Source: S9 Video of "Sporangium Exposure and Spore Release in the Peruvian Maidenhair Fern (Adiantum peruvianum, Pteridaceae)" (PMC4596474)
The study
The authors examine sporangia from the undersides of false indusia (flaps at the pinnule margin) of greenhouse-grown plants. They use microscopy and high-speed filming to study how the parts move as they dry and what happens to the spores.

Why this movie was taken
It is one of the high-speed recordings used to follow sporangium and spore motion. One sporangium was gripped at its stalk with tweezers and set vertically. It has a ring of cells, the annulus; when dried and split open, it has an apical cup and a basal cup (stalk side), joined by the annulus band. Single greyscale view, transmitted-light appearance, no stain or fluorescent marker. Recorded at 20,000 frames per second (0.05 ms between recorded frames), played at 20 fps; 22–25 °C, 50–60% humidity. No clock or scale bar; sporangia average about 310 by 232 µm, spores about 50 µm across.

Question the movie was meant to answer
How do the annulus, the two cups and any spores move over time, how fast and in which directions?

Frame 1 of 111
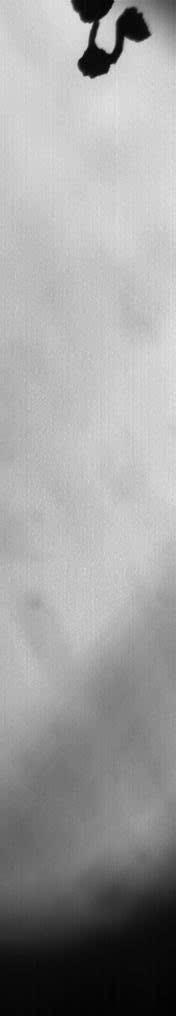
The sporangium is a water-powered catapult, and it appears here already split open and probably loaded, before any visible release. Its annulus is a row of dead cells with thickened inner and side walls and a thin outer wall. As these cells lose water by evaporation, cohesion and adhesion keep the remaining water attached to the walls, so the outer walls are drawn inward and the band straightens, then bends backward, tearing the capsule into a basal cup on the stalk and an apical cup that usually carries most of the spores. In other leptosporangiate ferns, the tension ends when vapour bubbles form in the annulus cells; the band then springs back within tens of microseconds and flings out spores, while water moving through the walls slows the final closure.

In this frame, compact opaque bodies are joined by slender curved strands, fitting cups linked by a bent annulus. Which body is which cup is uncertain in silhouette, as is whether the masses include spores; none is seen in free flight. The long empty space below the sporangium would allow a launched spore or fragment to be followed. At 0.05 ms per frame, the recording tests how quickly stored elastic energy becomes motion, and which parts move.

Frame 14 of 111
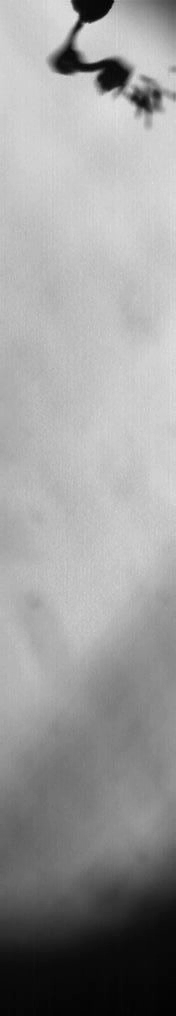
The catapult fires: the sporangium stays still through frame 9, about 0.4 ms, then its annulus begins to recoil within the single exposure of frame 10. The stalk is caught there in two sharp positions, so its first jump took well under 0.05 ms. The outer cup swings down and around the other, and by frame 11 small bodies, probably spores, are already streaking out, some beside the outer cup and several from the edge of the other, so both cups were loaded. By frame 14 they travel ahead of the outer cup as a loose group, and the fastest on that side are leaving the view. The cups remain well apart, so the annulus has not closed.

The likely trigger is cavitation in the annulus cells, which abruptly ends the water tension and frees the stored elastic energy; bubbles cannot be resolved here. The thin strand from the uppermost body bends as the middle body shifts the opposite way from the spores, consistent with recoil of a flexible stalk. This revises the first note: the upper body is probably the grip, the middle body the basal cup and the swinging one the apical cup.

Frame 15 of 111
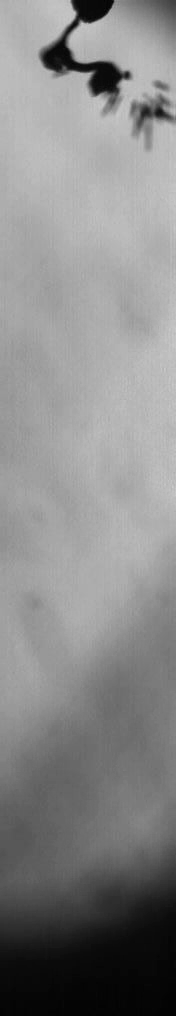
The apical cup is now emptying by inertia: its sling-like swing has been checked while the spores fly on. In 0.05 ms the cup shifts slightly back toward the stalk side, and clear space opens between it and the main spore group, which fans out as separate streaks. One well-separated streak advances by roughly two to three of its own widths, so if each body is a single 50 µm spore, its speed is a few metres per second in projection.

Two further streaks lie just beneath the cup, angled toward the stalk side, unlike the leading group. They are probably late-leaving spores, thrown differently because the cup had turned before they came free.

The basal cup and the annulus shift together, opposite to the leading spores, bending the stalk further and strengthening the recoil reading. The cups stay as far apart as before: the annulus has ejected spores without closing, consistent with water movement and wall friction braking its remaining recovery.

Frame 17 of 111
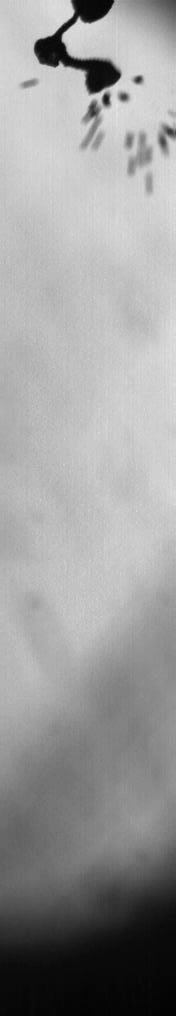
The sporangium goes on shedding spores over a wide fan of directions and speeds while its own motion dies down. The leading spore keeps advancing about two to three spore-widths per frame, and the spores beneath the apical cup continue obliquely toward the stalk side at similar speed, with more bodies behind them. This supports staggered release from a turning cup. Several compact, barely streaked bodies beside the cup drift at well under half that speed; they are probably spores that separated after the cup had lost most of its momentum.

One spore-sized body emerges beside the basal cup and flies away on the opposite side, perhaps a spore that had lodged there and was shaken loose by recoil.

The basal cup's backward shift shrinks from one frame to the next, as the bent stalk probably resists it. The cups come no closer together, while the annulus now shows a toothed outer edge, probably marking individual cells. Its fast recoil has stalled, fitting the braking inferred earlier.

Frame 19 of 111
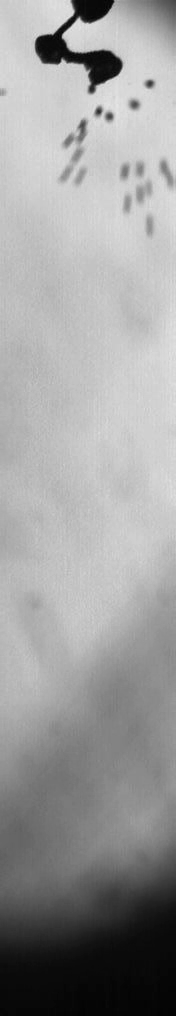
The spores have become independent projectiles, carrying whatever velocity they had on leaving the cup. The leading spore covers a similar distance in each of the two frames, and the later spores keep their oblique paths. Bodies of this size probably lose speed to air drag over milliseconds, so little slowing is expected in 0.1 ms. Small velocity differences are pulling clumps apart: one dark body below the apical cup resolves into two spores, and a long streak in the oblique group separates into two in line. The compact stragglers still move at about one third of the leader's speed, and the spore thrown the opposite way is leaving the view.

The apical cup now swings back toward the grip, its outline turning rounder, while the basal cup barely moves. This corrects the idea that motion was simply dying away: the annulus is probably rebounding or twisting elastically. The cups remain apart. A small knob at the apical cup's lower edge may be a trapped spore or torn wall.

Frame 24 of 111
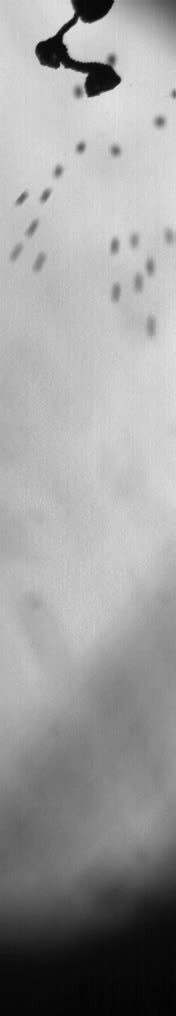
The sporangium is now ringing elastically, while its spores coast on the speeds they were given at release. Over 0.25 ms the apical cup swings away from the grip again, reversing its earlier motion, and its outline turns from rounded to pointed; the basal cup follows only slightly. This supports elastic oscillation or twisting of the annulus and stalk. The cups come little closer, so final closure is still held back.

The leading spore still covers a nearly equal distance in each frame, so drag has taken little speed so far. The oblique group strings out because its front spores move about twice as fast as its rear ones, probably a record of the cup losing speed as it shed them.

The knob on the apical cup proves to be a separate body, probably a spore, drifting off at roughly one-seventh of the leader's speed. Another emerges from behind the cup, moving slowly toward the grip. Both probably came loose with little push.

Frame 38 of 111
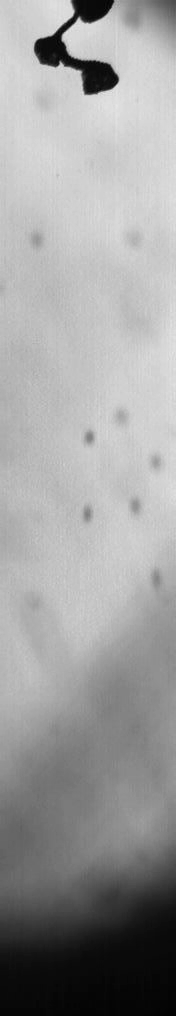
The spores are now coasting and losing momentum to air, while the sporangium's ringing fades. Over these 0.7 ms the leading spore's step per frame shrinks by roughly 15%, as does that of a follower. Drag in still air is the likely cause, as gravity would add almost no speed in so short a time. The group stretches along its flight path because the fastest spores pull ahead, and most of the oblique group leaves the view.

The two slow bodies near the apical cup blur steadily as they drift, so they are moving along the line of sight as well. This weakens the earlier idea that they came loose with little push: their projected speeds understate their real ones.

The apical cup still swings through about two smaller cycles of 0.35–0.4 ms each, as expected of a damped elastic arm. Beneath the ringing its average position also edges toward the basal cup, by about a quarter of a spore width, and the cup turns a little further inward. That may be the start of a slow return, paced by water moving through the annulus walls, though so large a swing makes it hard to separate yet.

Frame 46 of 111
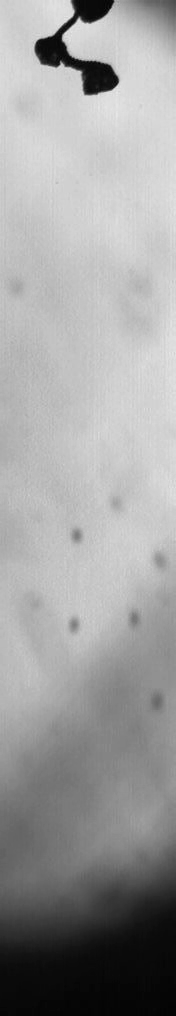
The spores are now spreading as a loose, drag-slowed cloud, while the sporangium still rings weakly. Over 0.4 ms, the fastest spores lose roughly 6–9% of their speed, and a straggler moving at about 40% of the leader's speed loses slightly less. A loss roughly in proportion to speed is what air drag does, whereas gravity could not slow them like this. The leader still pulls ahead, since the speeds set at release differ far more than drag has removed. Several trailing spores blur as they leave the focal plane, so the cloud also widens in depth. Some streaks tilt away from their flight path, which may mean tumbling.

The two slow bodies shed near the apical cup keep separating: one drifts sideways, the other passes the grip and leaves view.

The apical cup makes one more clear swing out and back, by over a third of a spore width, and its inward turn continues by a further 2° or so. The annulus remains open, but it is probably already creeping closed at a pace set by water flow through its walls.

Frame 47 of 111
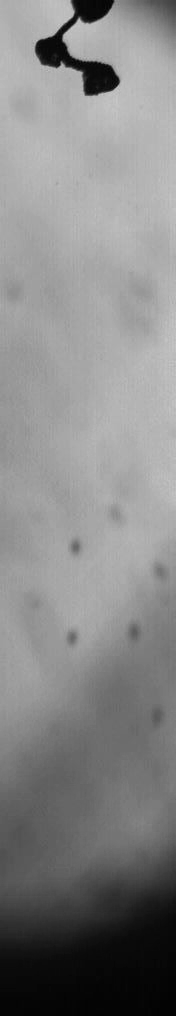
The spores simply coast on for another 0.05 ms, while the sporangium barely stirs. The leading spore still makes the largest step, the spores behind it slightly shorter ones, and the slow straggler about 40% of the leader's, so the group keeps stretching along its path. No slowing shows in a single frame, as expected: a 50 µm spore of roughly water density should lose its speed to air over several milliseconds, so drag would remove only about 1% here. That estimate also fits the modest slowing seen over earlier, longer intervals. The spores keep separate, nearly parallel courses, with no sign of clumping or collision.

The apical cup moves outward by about a tenth of a spore width, part of the ringing that is still dying away. Any slow closure is far too gradual to see in one frame beneath that swing. The overall dimming affects empty air too, so it is probably lamp flicker.

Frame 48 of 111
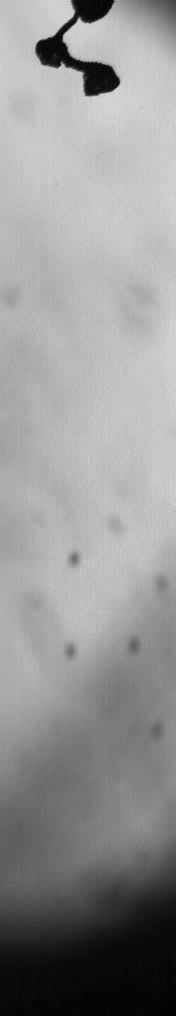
The spores coast for another 0.05 ms as a spreading cloud, each still sorted by its launch speed. The farther a main-group spore is from the sporangium, the larger its step: the leader advances about 14 units for roughly 11 by the rearmost clearly visible one, and the slow straggler moves at less than half the leader's speed. This pattern points to a nearly simultaneous release, with distance set mainly by launch speed. At the leader's present speed, its whole flight would have taken nearly 50 frames, yet only some 37 have passed since the burst. It must therefore have started faster, which agrees with the air drag inferred earlier, although one-frame steps are too coarse to show slowing directly.

The apical cup is near the outer turning point of a small swing and hardly moves. Brightness recovers across empty air as well, supporting lamp flicker.

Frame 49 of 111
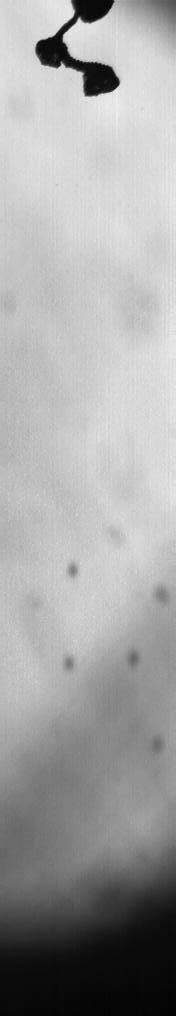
The spores keep coasting away from the sporangium for another 0.05 ms, with no new event. The leader and the next spore advance about 13 units, the ones behind them about 12 and the rearmost clear ones 10–11, so distance still sorts with launch speed. The leader's step differs little from the last one, and a one-frame difference of this size is within measurement error.

The leader now moves nearly two in-focus spore widths per frame, roughly 1.8 m/s in projection if it is a single 50 µm spore; its own outline is widened by defocus and would give too low a figure. Drag explains the drop from nearly 3 m/s at launch.

The apical cup stays at the turning point of its small swing, and one frame is too short to reveal any slow closure beneath it.

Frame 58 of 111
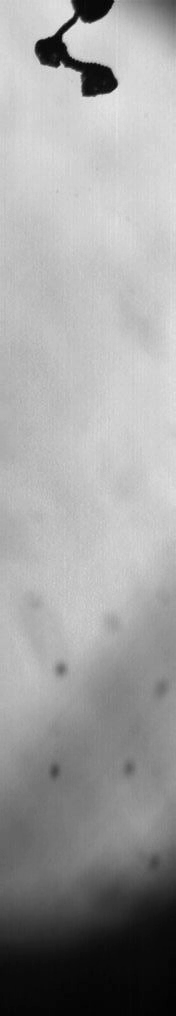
The spores are still coasting and slowing gently in air, now fanning out sideways as well as along their path. Over 0.45 ms the leader advances about 13 units per frame and the faint, out-of-focus rear spore just under 10, which stretches the gap between them by over a tenth. Two mid-group spores drift apart because one veers more to the side, so small differences in launch direction also disperse the cloud.

Most clear spores lose roughly 3–6% of their speed from the first half of the interval to the second. That fits the slowdown over several milliseconds estimated earlier for spores of this size, though the change is close to measurement error. The slow straggler leaves at the side, and the leader is nearing the unlit end of the view, where it will be lost from sight rather than stopped.

The annulus is now slowly curling on. The apical cup's remaining swings are only about a unit wide, and beneath them the cup has turned about 3° further inward since frame 46 while the basal cup keeps its place. The direction matches the launch stroke, so this is probably the start of the slow return, with the annulus still far from closed.

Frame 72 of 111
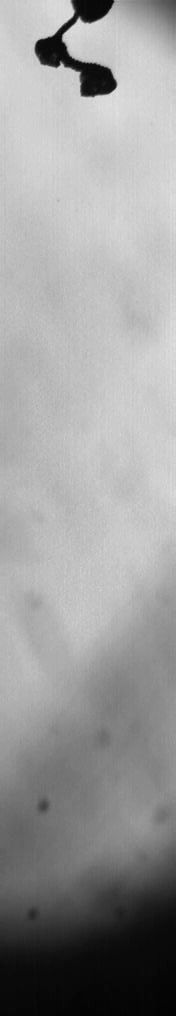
The spores keep giving up speed to the air, and the braking is now clear: over 0.7 ms, the five that can be followed throughout slow by about 5–13% between the first and second half. That fits a slowing time of several milliseconds. At roughly 1 m/s, each would probably coast a few more millimetres, which could carry it out of the still air beside the frond before settling or air currents take over.

The cloud widens as well. Two foremost spores separate sideways by nearly a fifth because one heads more toward the stalk side. One rear spore blurs and fades while another sharpens, so they are also moving along the line of sight. The leader vanishes into the unlit region early on.

The annulus goes on closing slowly about 3 ms after the burst. The apical cup turns inward by a further 2° and its outer side draws in by about a sixth of a spore width, while the basal cup stays put and the ringing has almost gone. In Polypodium, water-limited closure takes hundreds of milliseconds, so only its very beginning can fall within this recording.

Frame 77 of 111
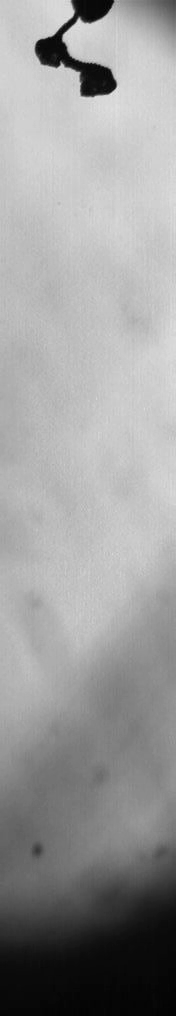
The spores still coast under drag, with no new release. The sharp spore advances about 9 units per frame, roughly 1.1 m/s if an in-focus spore is 50 µm wide, while the blurred rear spore and the one on the apical-cup side each make about 7.4. The gap between the sharp and rear spores therefore keeps growing. Any slowing within these 0.25 ms is too small to measure, but the whole flight shows it: the sharp spore has averaged over 12 units per frame since the burst, so it now moves at about 70% of its mean speed. Simple drag would give a slowing time of about 5 ms, agreeing with the earlier estimate of several milliseconds.

The foremost visible spore fades into the unlit region, and the rear one grows fainter, probably moving farther out of focus. The apical cup moves inward by only about a twentieth of a spore width, the pace expected if the slow return of the annulus continues.

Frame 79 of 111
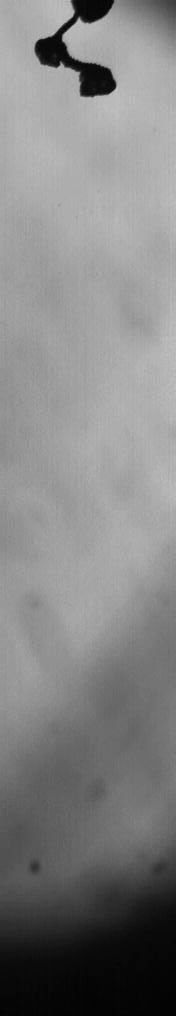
The spores coast for another 0.1 ms and nothing new is released. The sharp spore advances about 8.5 units per frame, against roughly 7.5 for the blurred rear spore and 7.5–8 for the one on the apical-cup side. The sharp spore's gap from the rear one therefore widens by only a unit or two. Its step is slightly below the 9 measured before, which fits continued drag but is within error.

The apical-cup-side spore changes outline, from obliquely elongated to more compact, without an obvious change in course. It may be tumbling, as an angular, off-centre-pushed spore could after leaving the cup; two overlapping spores could look the same, and low contrast near the unlit edge makes either reading weak.

The light dims everywhere, and in so short a time the slow return of the annulus adds less than a tenth of a spore width to the apical cup's position, too little to judge on its own.

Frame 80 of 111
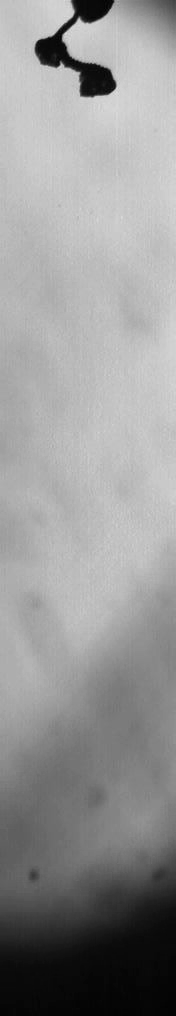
The spores coast for another 0.05 ms, about 3.5 ms after the burst, and the system does nothing else measurable. The sharp spore advances about 8 units, the blurred rear spore about 7 and the one on the apical-cup side 6–7, roughly 0.8–1.1 m/s if an in-focus spore is 50 µm wide. These steps fall slightly below the last ones, but the difference is within error. At this speed a 50 µm spore of roughly water density would lose about 1% per frame to air drag, while gravity would add less than 0.1%, so neither should show here.

The apical-cup-side spore keeps a slightly oblique outline, with no progressive turn from one frame to the next. That gives the tumbling suggested last time no support; the low contrast near the unlit edge probably explains the apparent change of shape.

The apical cup hardly moves in a single frame, as expected when the annulus is returning only slowly.

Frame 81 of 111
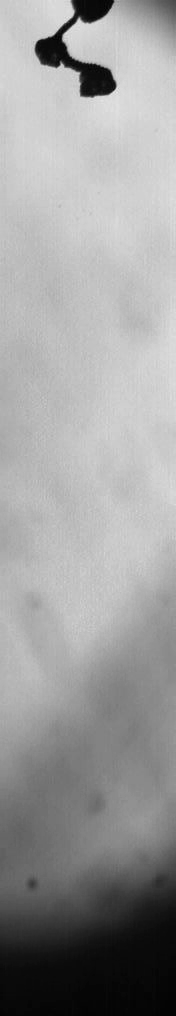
The spores coast for another 0.05 ms, and the sporangium adds nothing to their motion. The sharp spore advances about 9 units and the blurred rear spore and the one on the apical-cup side about 7 each, so the sharp spore still draws slowly ahead. Its step is no smaller than the 8 measured last time, which confirms that the earlier dip was measurement error rather than stronger braking; drag becomes visible only over many frames.

The sharp spore also moves about one unit sideways, toward the basal-cup side, while the apical-cup-side spore holds its course or edges the other way. This fits the sideways spreading seen earlier, probably set by slightly different launch directions, though one frame is weak evidence. Both are close to the unlit region and will soon be lost from sight.

The annulus's slow return likewise shows only over many frames: the apical cup does not measurably move in this one, yet it has turned about 7° further inward since frame 46, while the basal cup has kept its place.

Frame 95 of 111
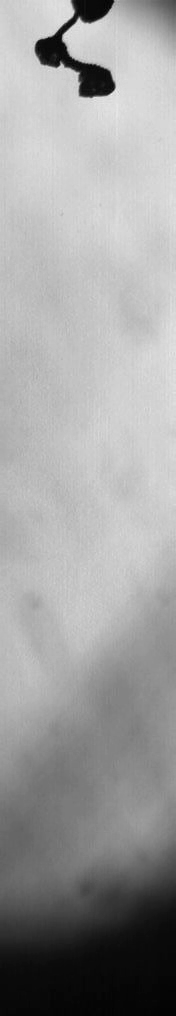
The last trackable spores are still giving up speed to air, and over these 0.7 ms the braking shows again. The blurred rear spore averages about 6 units per frame, slowing by roughly a tenth from the first half to the second. The sharp spore makes about 7.7 before fading into the unlit region after frame 88, and the apical-cup-side spore is lost sooner. Compared with about 7.4 and 9 some 0.5–0.7 ms earlier, both declines fit a slowing time of 4–5 ms, close to the earlier figure. A 50 µm water-density sphere would slow at about that rate, though errors in tracking blurred bodies leave room for lighter or angular spores. At roughly 0.8 m/s, about 3 mm of coasting would remain in still air.

Both spores drift steadily toward the basal-cup side, confirming the sideways component suspected for the sharp one.

The annulus keeps closing slowly about 4 ms after the burst: the apical cup turns inward by another 2° and its outer side draws in by about an eighth of a spore width, while the basal cup holds still. Ringing is now almost absent, so this is a steady return rather than a swing.

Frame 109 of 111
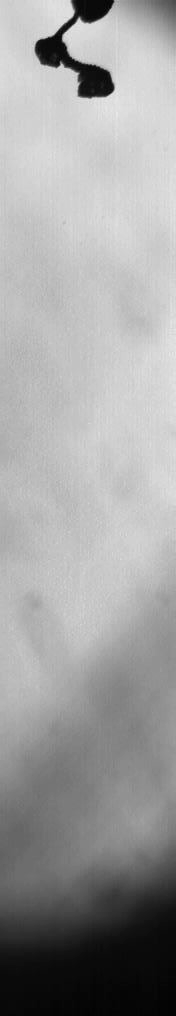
The last trackable spore keeps losing speed to the air until it fades into the unlit region just after frame 102, leaving no clear free spore in view. It advances about 5 units per frame, roughly 0.7 m/s if an in-focus spore is 50 µm wide, against 6 over the preceding interval, and still edges toward the basal-cup side. That decline suggests a slowing time of about 4 ms. Its whole flight gives nearly the same value: since the burst it has averaged over 9 units per frame, so simple drag would put its launch near 2 m/s and its slowing time at 4–4.5 ms. In still air it would probably coast nearly 3 mm more.

The stalk and basal cup hold still nearly 5 ms after the burst, but the annulus goes on curling: the apical cup turns inward by almost another 2°, slightly more slowly than before. The fast stroke launched the spores, and a slow return, probably limited by water flow through the walls, is still under way.

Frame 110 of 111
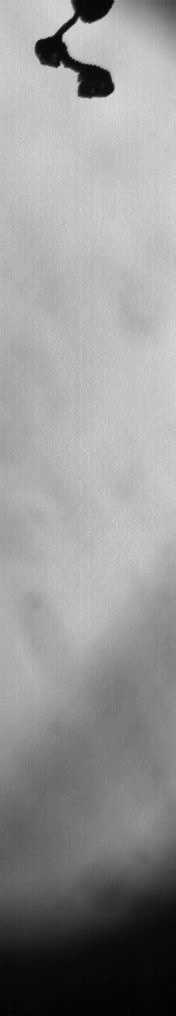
The sporangium sits in a partly recovered posture, and nothing measurable happens in this 0.05 ms. The stalk and basal cup keep the same outline and position, about 5 ms after the burst, and the apical cup's slow inward turn is far too gradual to show in one frame. No spore can be followed in flight: the faint smudges in the open space stay where they were, and the change near the unlit end is a general dimming, in line with the lamp flicker seen before.

The elastic energy freed by the fast stroke has been spent or damped, since no swing remains. The recovery that continues is probably paced by water creeping through the annulus walls.

Only the spores seen in flight can be said to have been launched: the cups are opaque silhouettes and could still hold others.

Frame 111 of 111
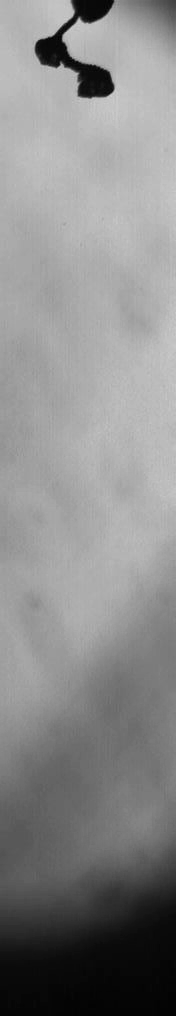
The sporangium ends the recording still slowly closing, although this last 0.05 ms alone shows no measurable change. The stalk and basal cup keep their positions about 5 ms after the burst, no spore can be followed in flight, and the slight dimming spans empty air too, so it is lamp flicker.

The movie captures a launch that was over within a fraction of a millisecond, then elastic ringing that faded over 2–3 ms, while the spores coasted and slowed in air. Beneath that ringing the annulus began a much slower return: since frame 46 the apical cup has turned about 11° inward, and its near edge has come closer to the basal cup by over half a spore width, with the basal cup fixed. Its pace has eased from roughly 5° to 2–3° per millisecond. That fits the slow, water-limited recovery suggested earlier, though these silhouettes cannot show the water or which annulus cells cavitated. Only a much longer recording could tell how far the cups eventually close.

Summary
The sporangium is a water-powered catapult. Drying is known to put the water in its dead annulus cells under tension, bending the band backward and storing elastic energy; in other ferns, cavitation then releases it. Here the split sporangium stayed still for 0.4 ms. By 0.45 ms its annulus was recoiling, and by 0.5 ms spores were leaving both cups. The apical cup swung around the basal cup and checked, while the spores flew on and the basal cup recoiled the opposite way, bending the stalk. Spores left over several frames, in a main group and a later oblique group. The sporangium rang elastically with a period of 0.35–0.4 ms, fading by about 3 ms. Beneath the ringing the annulus began a slow return that continued to the end, turning the apical cup some 11° further inward after frame 46. The main spores set off at roughly 2–3 m/s in projection and slowed in air with a time constant of 4–5 ms; the last was lost after 5.05 ms. At 5.5 ms the annulus was still open. Cavitation and water-limited braking remain inferences.

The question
The movie answers it largely. The annulus fired within frame 10, and by frame 14, about 0.2 ms later, the apical cup had swung down past the basal cup. The line joining the cups turned by roughly 75° (frames 1 and 24), but their spacing barely changed. The basal cup moved opposite to the main spores. Most spores flew away from the grip, some obliquely toward the stalk side, and one almost backward (frames 14–24). A second, far slower movement followed: the apical cup curled inward at about 5° per millisecond, easing to 2–3° (frames 30–111), while the basal cup, once its ringing faded, stayed put. Frames 24–109 also show spores coasting under drag. Speeds are uncertain because there is no scale bar or depth information, the stroke spans few frames, and identifying the cups relies on silhouettes. Full closure was not seen.

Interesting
1. The spores leave in two sprays, with the front of the oblique one faster than its rear (frames 15–24). Both followed sprays trace back to the apical cup, at about frames 11–12 and 14–16. Release timing in a turning cup may set direction and speed, broadening dispersal. Moderately sure. Two-camera filming at higher speed could link each exit to cup angle.

2. The annulus checks partway, rings, and is already creeping closed before the ringing ends (frames 30–111). Ringing and creep are fairly certain, their causes are not: slow water flow through the walls may set the creep, or wall viscoelasticity, or later cavitation of remaining cells. Compare stalk-held with basal-cup-held sporangia, image bubbles, and record for seconds.

3. Only about 20 airborne bodies are visible in frame 24, whereas most sexually reproducing ferns of this order make 64 spores per sporangium (PMC5543276). Some may stay in the cups for later release, though overlap, earlier loss or exit from view could explain the shortfall; several spores had already left the view. Low confidence. Count spores in intact sporangia and in fired cups.

